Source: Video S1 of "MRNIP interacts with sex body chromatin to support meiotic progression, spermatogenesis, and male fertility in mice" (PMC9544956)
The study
The authors use mice carrying a knockout allele of Mrnip, which encodes a protein linked to DNA double-strand break repair, to ask what the gene does in the testis and in male fertility. Heterozygous Mrnip+/- males serve as controls for Mrnip-/- littermates.

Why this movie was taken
It is the control (Mrnip+/-) recording of a computer-assisted sperm analysis (CASA). Material extracted from the cauda epididymis was incubated for 30 min in human tubular fluid medium with bovine serum albumin at 37°C (capacitating conditions), diluted and imaged on a Hamilton Thorne CEROS II system. Single panel, bright objects on a dark background; no fluorescent marker is described. Coloured dots and lines, a blue frame and the maker's logo are overlaid on the image; the paper does not explain the colour code. The movie has 30 frames and plays in slow motion; frame interval and scale are not given.

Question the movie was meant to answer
What does the epididymal extract of a control male contain, and what is the movement state of any sperm in it?

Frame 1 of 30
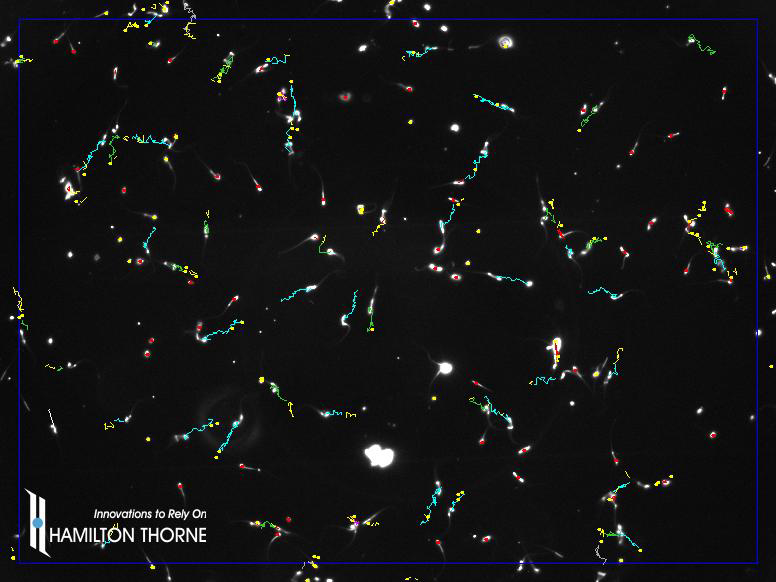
The control epididymis has delivered a dense population of formed sperm, many with a compact, light-scattering head and a faint, thin flagellum trailing behind it. Such cells are the end product of meiosis and spermiogenesis in the testis, followed by maturation in the epididymis. Mrnip is linked to double-strand break repair, which meiotic recombination requires, so this Mrnip+/- sample sets the reference for whether its loss changes sperm output or movement.

In mouse sperm generally, dynein motors slide the axonemal microtubules to bend the flagellum. In capacitating medium, bicarbonate raises cAMP, albumin removes membrane cholesterol and calcium enters through CatSper, which together can turn a regular beat into vigorous hyperactivated bending.

One frame cannot show movement, but paths already extend from many heads, so the software has probably drawn displacement over the whole recording. Many paths advance with a fine zigzag, as expected when each beat swings the head sideways; others are short or tangled. Numerous sperm carry only a dot, probably because they stay in place, so motility looks mixed. Flagella range from straight to curved. Large round bright bodies, one with flagellum-like filaments attached, may be round cells, sperm clumps or debris; this contrast cannot tell them apart.

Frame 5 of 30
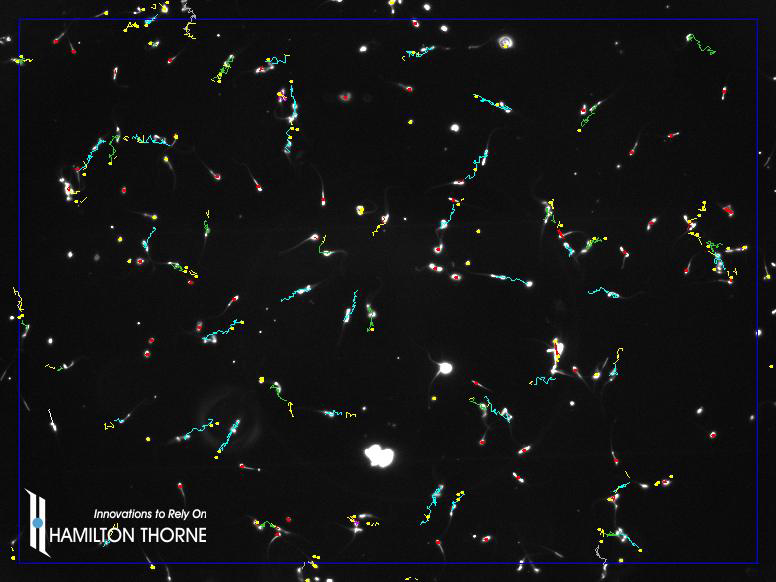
Part of this control sperm population is now visibly swimming: active flagella bend from side to side and push their heads along the paths. Near the centre, one sperm advances about a head length while its trailing flagellum goes from curved to nearly straight, and neighbours also step forward, with their heads swinging off the line of travel. Dynein activity probably alternates between opposite sides of the axoneme, so the bend reverses and the head recoils, giving the zigzag.

Beating does not always bring much progress. One sperm on a short path bends sharply behind its head and moves little, which could be early hyperactivation or partial tethering; four steps cannot separate these.

Other sperm, several with straight flagella, keep both position and shape, so they are immotile over this interval. The large bright body with filaments also stays put. The paths themselves do not grow as heads advance along them, supporting the earlier reading that they summarise the whole recording.

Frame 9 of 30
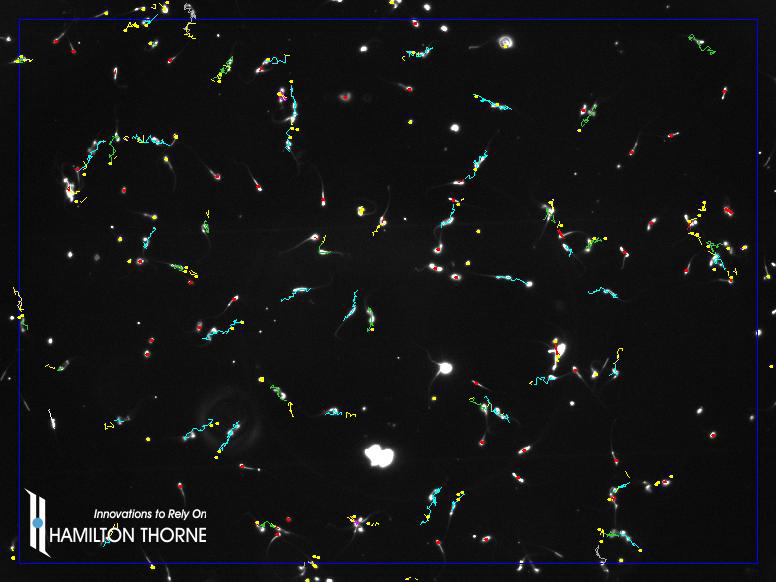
The motile sperm keep both beating and advancing, at about the same pace as over the previous four steps, so their axonemes still turn bends into travel. Below the centre, the sperm with the short, tangled path opens its hook, straightens, then bends again while its head edges forward only a little. Its dynein is clearly active, but less of the bending becomes net thrust. A brief attachment to the glass, or an asymmetric beat as in early hyperactivation, would both fit.

The sperm on the longer path just to its side moves along its line with a gently curved flagellum, the pattern expected when successive bends roughly balance. Another sperm slips past the lower tip of the irregular bright clump and moves away along its path, so it seems not to be bound there. The clump stays behind but rocks, its bulging side swinging out and back, while fixed cells near it keep still. A live sperm caught in it may be pulling.

Many other sperm keep the same position and flagellar shape. That persistence strengthens the reading of a stable, non-beating fraction, though not whether those cells are dead or merely quiescent.

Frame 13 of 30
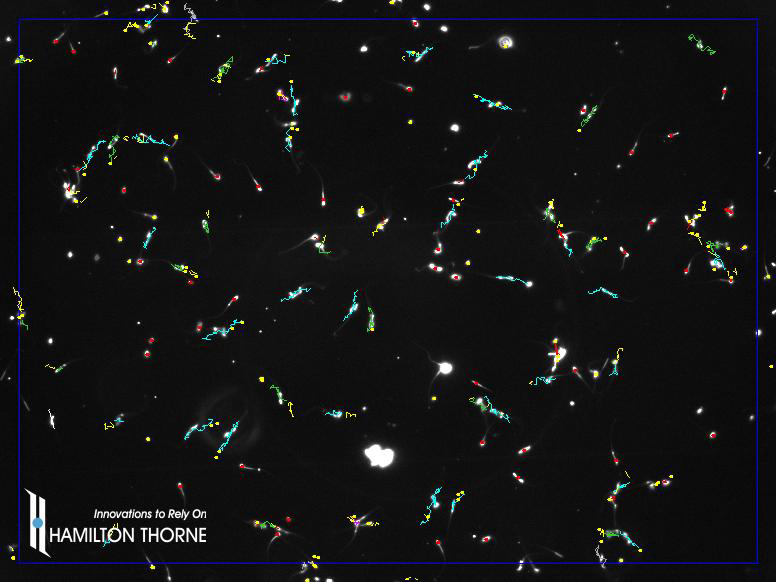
Flagellar bending in the motile control sperm now visibly reorients heads as well as carrying them forward. Near the centre, the sperm with the long curved tail deepens the hook just behind its head, then opens it again, and the head then lies a little farther along its path. The bend probably starts in the midpiece as dynein slides one side of the axoneme. An asymmetric, calcium-driven beat could make such a hook, but one bend does not show hyperactivation.

The sharpest turn is made next to a non-beating neighbour. A sperm that had been swimming straight swings its head through roughly a right angle, and the head shortens, turns bright and comes up against the neighbour's head. In other mouse sperm, the head scatters more light as the cell rolls about its long axis, and occasional rolls change the swimming direction abruptly (PMC4354980). A roll is therefore a good explanation here, although a collision or a focus change could contribute.

A further sperm, near the top of the central group, arches strongly on its longer path, so deep bending also occurs in cells that progress. The straight-tailed sperm still do not move.

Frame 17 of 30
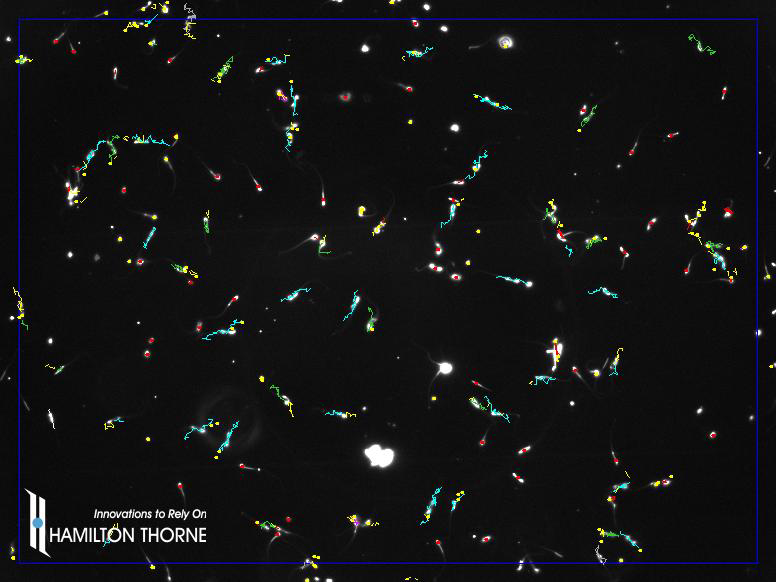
The control sperm differ more clearly in how well bending turns into travel. Near the centre, the sperm on the smooth path steps steadily toward a small bright body with its head nearly in line, so successive bends probably balance and their side forces largely cancel. The deeply arched sperm higher in the central group loosens its arch and edges forward, so that deep bend was one phase of a continuing beat.

The sperm on the short, tangled path curves sharply to one side again, but it still noses forward by a smaller step. It is therefore a slow, strongly bending swimmer rather than a cell fixed in place, which favours an asymmetric beat or a loose hold over firm tethering.

The irregular clump toward the right of the central group keeps its side projection and continues to rock, its bulging side swinging in after swinging out. Because the swing reverses repeatedly while fixed cells nearby stay still, an attached live sperm probably pulls on it; passive drift would not be expected to reverse so often. By contrast, the filaments on the large round body hold their shape, so nothing there visibly beats, and the straight-tailed sperm remain still.

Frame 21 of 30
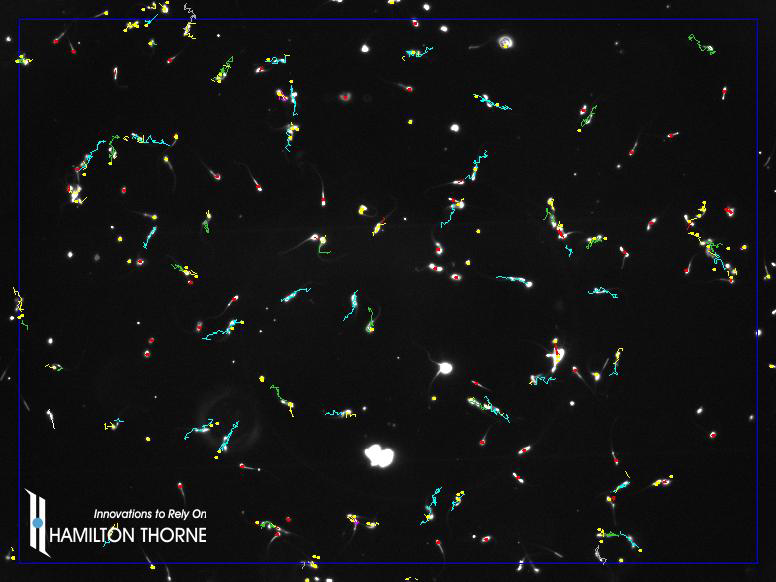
Both bending and progress continue in the motile control sperm, so their axonemes are still cycling rather than stalling in one bend. In the upper central group, the lower of two swimmers reaches a non-beating sperm at the end of its path, and its head turns aside there, becoming compact and bright. The neighbour is not visibly pushed away, so the swimmer may be rolling, deflecting off it or briefly sticking. The upper swimmer meanwhile straightens from its arch and comes nearer to a second non-beating cell.

Near the centre, the sperm that had turned sharply stays alongside its non-beating neighbour with little head travel. Its flagellum keeps a curve to the same side, so this looks like a held, one-sided bend rather than a full bend reversal; contact with the neighbour or a biased beat would fit.

The sperm beside the clump moves farther from it, strengthening the view that it is free, while the clump goes on rocking. The filaments on the large round body still do not move, and neither do the straight-tailed sperm.

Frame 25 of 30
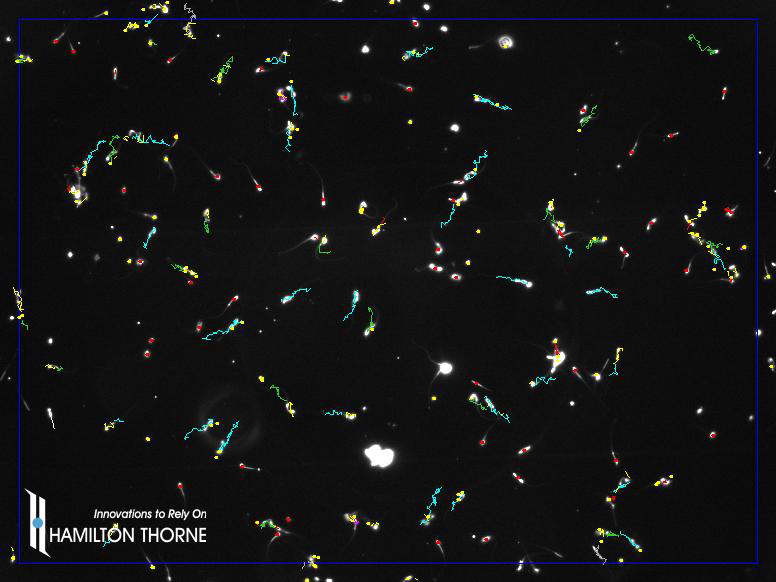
The motile control sperm keep converting bends into short forward steps, even where they crowd neighbours. In the upper central group, the upper swimmer moves down its long path with its head in line, then turns obliquely and arrives beside the head of a non-beating sperm. That neighbour is not visibly displaced, so close passage, contact and brief sticking all remain possible. The lower swimmer keeps swinging its head beside the non-beating cell it had reached.

Below the large round body, two sperm whose images overlapped become distinct: one advances along its path with its head lengthening into line, while the other stays back with a compact, bright head. They were therefore probably crossing rather than firmly joined. Another sperm, near the centre, still carries the looped flagellum it has had since the first frame, and now its front end lengthens outward with almost no head travel. A loop held to one side for this long fits a strongly biased, calcium-dependent bend or tethering better than an ordinary alternating beat.

The smooth-path swimmer reaches the small bright body, which does not move away. The filaments on the round body and the straight-tailed sperm remain still.

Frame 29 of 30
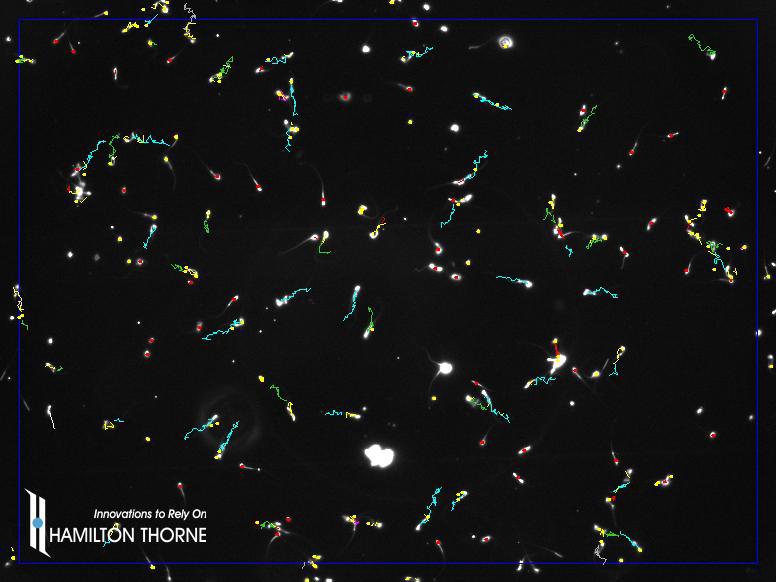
The motile control sperm are still beating and gaining ground as the recording nears its end. Near the centre, two sperm on longer paths swing their heads back into line and reach the ends of those paths, so alternating dynein activity is still giving net thrust. Their arrival there also supports reading each path as the whole recorded journey.

Below them, a sperm advances toward a non-beating neighbour. In the upper central group, the sperm that had come alongside a non-beating cell stays beside it, which makes brief contact or sticking more likely than simple passage. The looped sperm turns its head with almost no travel, so its strong bend still does not distinguish hyperactivation from tethering.

The straight-tailed sperm have not moved, whether dead or quiescent. This Mrnip+/- male therefore supplies many formed sperm, some progressive, some beating in place and many immotile, so one intact Mrnip copy is compatible with making swimming sperm.

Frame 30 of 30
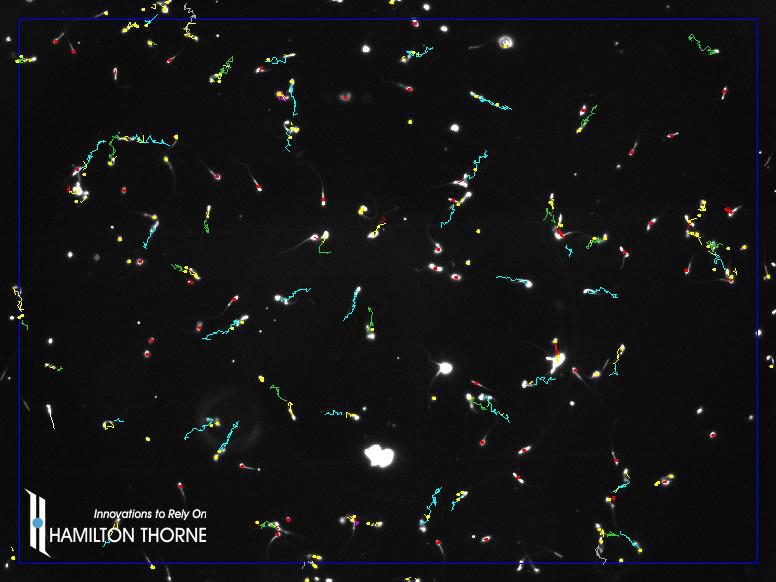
The motile control sperm are still within their beat at the last frame, and even this single step is enough for flagellar bending to swing several heads off line. Near the centre, the sperm on a short path changes from an elongated head to a compact, bright one as the region behind it bends. Below the large round body, the swimmer on the longer path turns its head crosswise, close to its slower neighbour. Dynein-driven bends probably rotate the head faster than they carry the cell forward.

The sperm below the clump makes another small advance away from it. In the upper central pair, the swimmer's head angles away from the non-beating cell but remains beside it, so contact has not clearly ended.

The straight-tailed sperm are unchanged, completing a mixed-motility reference for Mrnip-/-. This brief sample cannot show whether they are dead, or whether the motile cells have fully capacitated.

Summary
A mouse sperm swims when dynein slides axonemal microtubules and bends the flagellum; alternating bends push the cell forward and swing its head. In other work, bicarbonate, albumin and CatSper calcium entry during capacitation make this beat more vigorous. With no frame interval given, times here are frame numbers. Mouse sperm analysis elsewhere has used 30 frames at 60 Hz (PMC8290173), so this movie may cover only about half a second.

The control epididymis supplied many formed, flagellated sperm (frame 1). By frame 5, some were beating and advancing with zigzag head motion, and they kept a fairly even pace to the end. Around frames 11-13, one sperm turned through about a right angle and came against a non-beating neighbour. Two swimmers in the upper central group met other non-beating sperm, one around frames 18-21 and one around frame 25, and both were still beside them at frame 30. By frames 29-30, several progressive sperm had travelled from one end of their drawn paths to the other, so the overlay probably shows each whole track. Throughout, other sperm kept the same position and flagellar shape, whether dead or quiescent.

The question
This control extract contains many formed sperm in mixed movement states: some progress, some bend strongly with less travel, and many are immotile. Among the cells followed, a sperm with a short, tangled path covered roughly half to two thirds as far as steady swimmers, and a sperm with a looped tail about a sixth as far. Brighter round bodies and a rocking irregular clump are also present, but their identity is uncertain. The movie answers the question clearly in kind and only partly in amount. Frame 1 shows the contents; frames 1, 9, 17, 25 and 30 together show progression, the slow benders and the unmoving cells. Without interval, scale or an explained colour code, I cannot give speeds, motile percentages or a hyperactivated fraction. The companion Mrnip-/- recording shows still, round bodies and no recognisable tailed sperm, so the swimming cells are what sets this control apart; one recording of each cannot show how consistent that is or why.

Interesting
First, some sperm heads alternate between elongated and compact, bright forms as the flagellum bends (frames 12, 21, 30), once during a sharp turn. The flat head is probably rolling or tilting, with moderate confidence: in other mouse sperm, light scattered by the head rises with each full or attempted roll, and rolls can redirect the path (PMC4354980). Focus could still contribute. High-speed three-dimensional imaging of the same cells would test this.

Second, some sperm bend deeply with reduced travel, including one that keeps its flagellum looped to one side from the first frame to the last. Strong bending is well supported; its cause is not. Calcium-biased asymmetric beating and tethering both fit, and loose tethering has been seen in mouse sperm even with albumin present (PMC4354980). Longer recordings in non-stick chambers, with and without CatSper inhibition or capacitating supplements, could separate them.

Third, three compact bodies lie close together near the centre and never move. One has a curved tail, one a short kinked tail, and the third none that I can see. The third might be a detached head, another cell, or a sperm whose tail is out of focus. My confidence is low, because this contrast shows thin tails poorly. DNA staining with an acrosome and a flagellar marker would identify it, and a viability dye would show whether tailed immotile sperm are alive.

